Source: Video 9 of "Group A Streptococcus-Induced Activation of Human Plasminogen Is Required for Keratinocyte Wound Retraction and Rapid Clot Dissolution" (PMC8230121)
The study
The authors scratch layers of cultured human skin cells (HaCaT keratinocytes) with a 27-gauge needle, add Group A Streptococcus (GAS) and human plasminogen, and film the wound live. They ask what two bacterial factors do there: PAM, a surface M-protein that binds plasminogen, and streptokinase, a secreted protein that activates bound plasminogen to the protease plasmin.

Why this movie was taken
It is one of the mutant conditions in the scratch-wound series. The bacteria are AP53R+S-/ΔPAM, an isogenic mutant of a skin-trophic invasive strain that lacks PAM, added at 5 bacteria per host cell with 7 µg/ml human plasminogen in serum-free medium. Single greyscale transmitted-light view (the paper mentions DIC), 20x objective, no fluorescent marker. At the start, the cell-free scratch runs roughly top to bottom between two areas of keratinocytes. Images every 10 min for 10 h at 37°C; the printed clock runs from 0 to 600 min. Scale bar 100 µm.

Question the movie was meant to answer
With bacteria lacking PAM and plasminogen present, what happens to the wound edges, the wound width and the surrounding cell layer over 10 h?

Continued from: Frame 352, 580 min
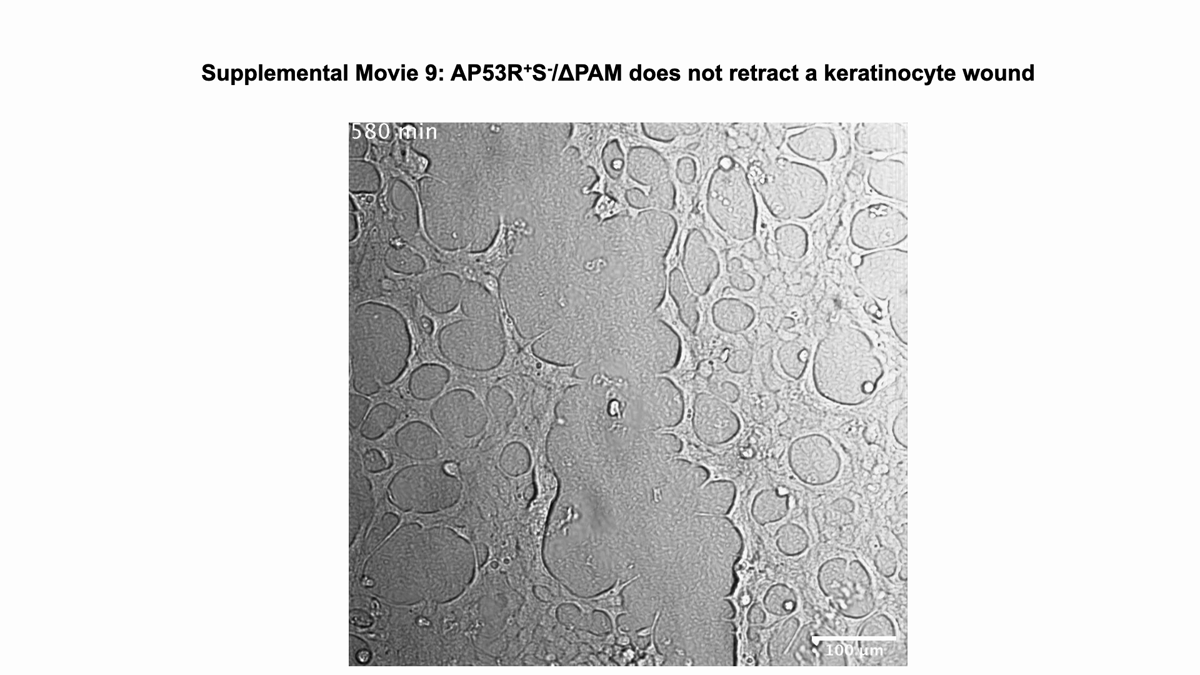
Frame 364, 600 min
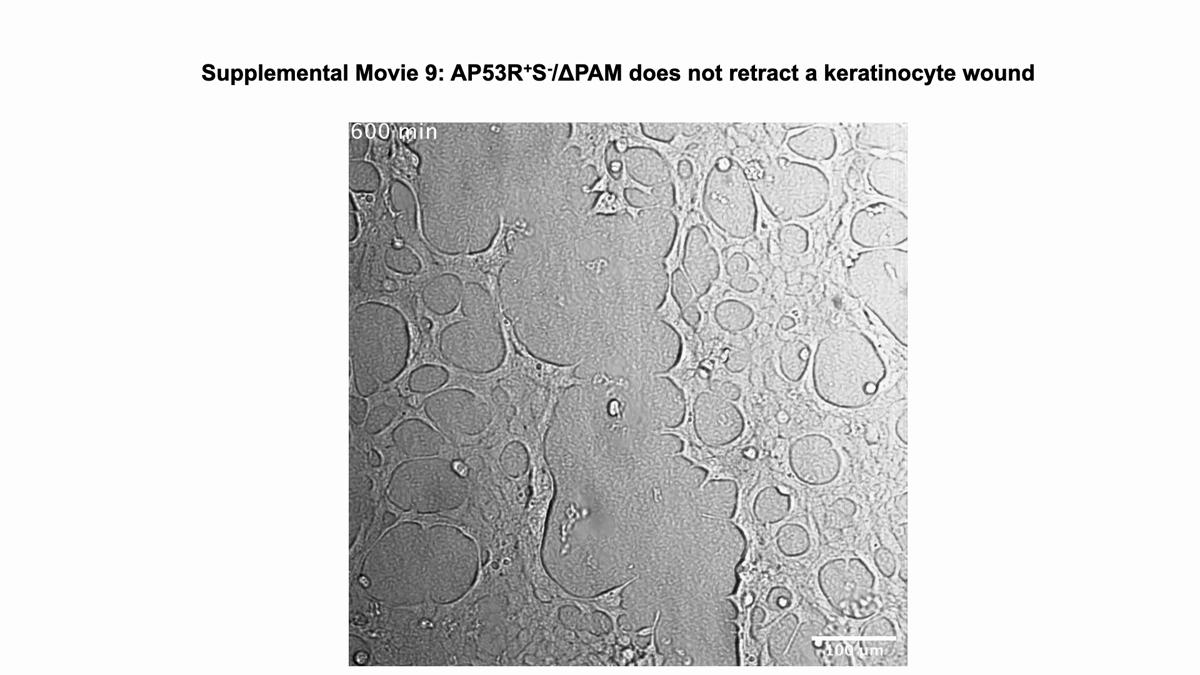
The keratinocyte mesh coarsens once more as the movie ends, while most margin contacts hold. At the far right, the tissue between two holes opens by 590 minutes, leaving a long, taut oblique border. A cord probably failed under actomyosin tension and passed its load to its neighbours. On the left margin above mid-wound, a fine spike is lost by 590, smoothing the arc. Behind the right edge, a few cells become more refractile, through early mitosis or weakening attachment.

By 10 hours the wound has not closed, and the margins have not peeled away as a sheet. The gap nevertheless spans about 90 µm between the closest facing points and nearly 240 µm across the long lower arc, about twice its starting width there, after a slow retreat from both sides since roughly 200 minutes.

Without PAM, the cells keep most anchors but lose cohesion. This fits PAM-docked plasmin driving faster retraction, but this field alone cannot separate residual plasmin, other bacterial products and serum-free stress.

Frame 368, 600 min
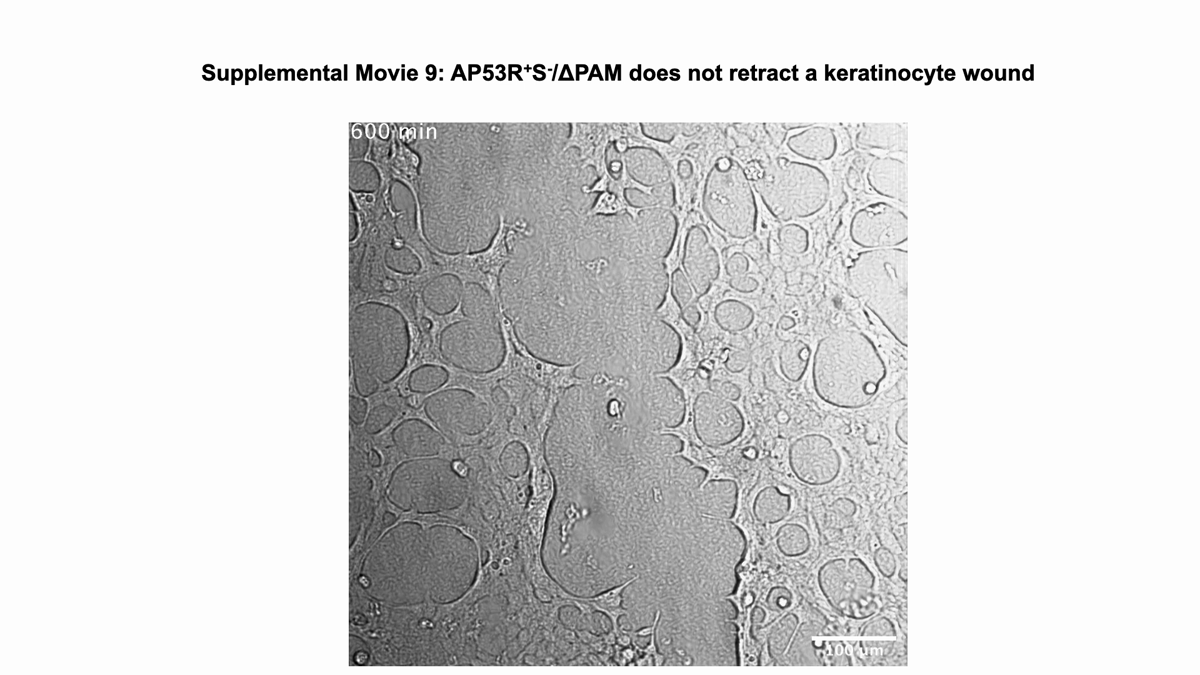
The keratinocytes have not changed, because the clock still reads 600 min and this is the same moment held on screen. The cords, holes and margin points are identical, so the stillness does not show that the mesh has stabilised; no further time has passed for adhesions to fail or recover.

The final outline does show how the edge failed. The gap is widest, nearly 240 µm, across the long lower left arc, where anchors were lost and cells pulled into a smooth, taut cord, and narrowest, about 90 µm, between facing points at mid-wound, where slender contacts still grip the dish. That pattern fits local adhesion failure under actomyosin tension better than the whole sheet letting go, but it cannot show whether residual plasmin, other bacterial products or serum-free stress weakened those contacts.

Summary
Keratinocyte sheets balance actomyosin tension against cell-cell junctions and integrin anchorage. For about 140 min spreading won: needle-damaged edge cells re-spread and single cells crept forward, narrowing mid-wound from 60–70 µm to about 40–45 µm. Closure then stalled. Rounded openings appeared inside the left sheet from about 160 min and in the right by 180–190, and by 470 min both sheets were meshes of taut cords around holes. From about 200 min the margins reversed and receded steadily; across the lower wound the gap was about 120 µm at 0 min, 130 at 190, 155 at 270, 200 at 470 and 240 at 600. Division continued throughout, with many round cells becoming pairs and flattening, most noticeably at 270–390 min. Specks, probably multiplying bacteria, dotted the lower gap by about 250–270 min and its upper floor by 440. Prominent slender anchors failed singly at 510–590 min, and their cells pulled into smooth arcs. Tension probably outpulled weakening contacts locally.

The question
Largely answered, with a caveat. Without PAM the wound first narrowed, then widened slowly, about twofold across the lower arc, to about 90 µm between the closest points (compare 0, 140, 270, 470 and 600 min). Neither sheet peeled back as a unit. The surrounding layer stayed attached and kept dividing, yet became perforated. The displayed title says the wound does not retract; relative to the parent strain with plasminogen (Movie 1), where the gap becomes nearly field-wide by 600 min with only cords at its edges, that is fair, but this edge is not stationary. In the companion movies, bacteria without plasminogen (Movie 3) leave no obvious holes, whereas plasminogen alone (Movie 4) and the streptokinase mutant with plasminogen (Movie 8) show late rounded openings. That points to plasminogen, perhaps activated by the host cells, rather than serum-free stress alone, but these are single fields that start with different gaps and densities. AP53 lacking PAM does not bind plasminogen, and PAM stimulates its streptokinase even in solution (PMC9173704), so any plasmin here should form slowly.

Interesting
First, holes become round and cord-bordered away from the wound, resembling tension-driven dewetting. Added plasmin (Movie 2) gives a similar cord-and-hole pattern within about 40 min, so low plasmin acting slowly is a plausible cause. The pattern is clear, the mechanism uncertain. Blebbistatin, E-cadherin and paxillin imaging, aprotinin and a uPA inhibitor would separate contractility, adhesion loss and the plasmin source.

Second, keratinocytes divide and often re-spread within 10–30 min while the sheet loosens, so integrin attachment may outlast cohesion. I am fairly confident of division, less so of this inference. A histone reporter with junction and integrin markers, plus tracking whether holes start beside dividing cells, would test it.

Third, the pair near the left mid-wound margin that divided by 320 min stays compact and almost stationary while the sheet recedes, and lies isolated in the gap by 440 min and to the end. It could be cells that kept their matrix grip but lost their neighbours, or dead remnants. I am confident it was left behind, unsure of viability. A viability dye with membrane and adhesion labels would distinguish these.

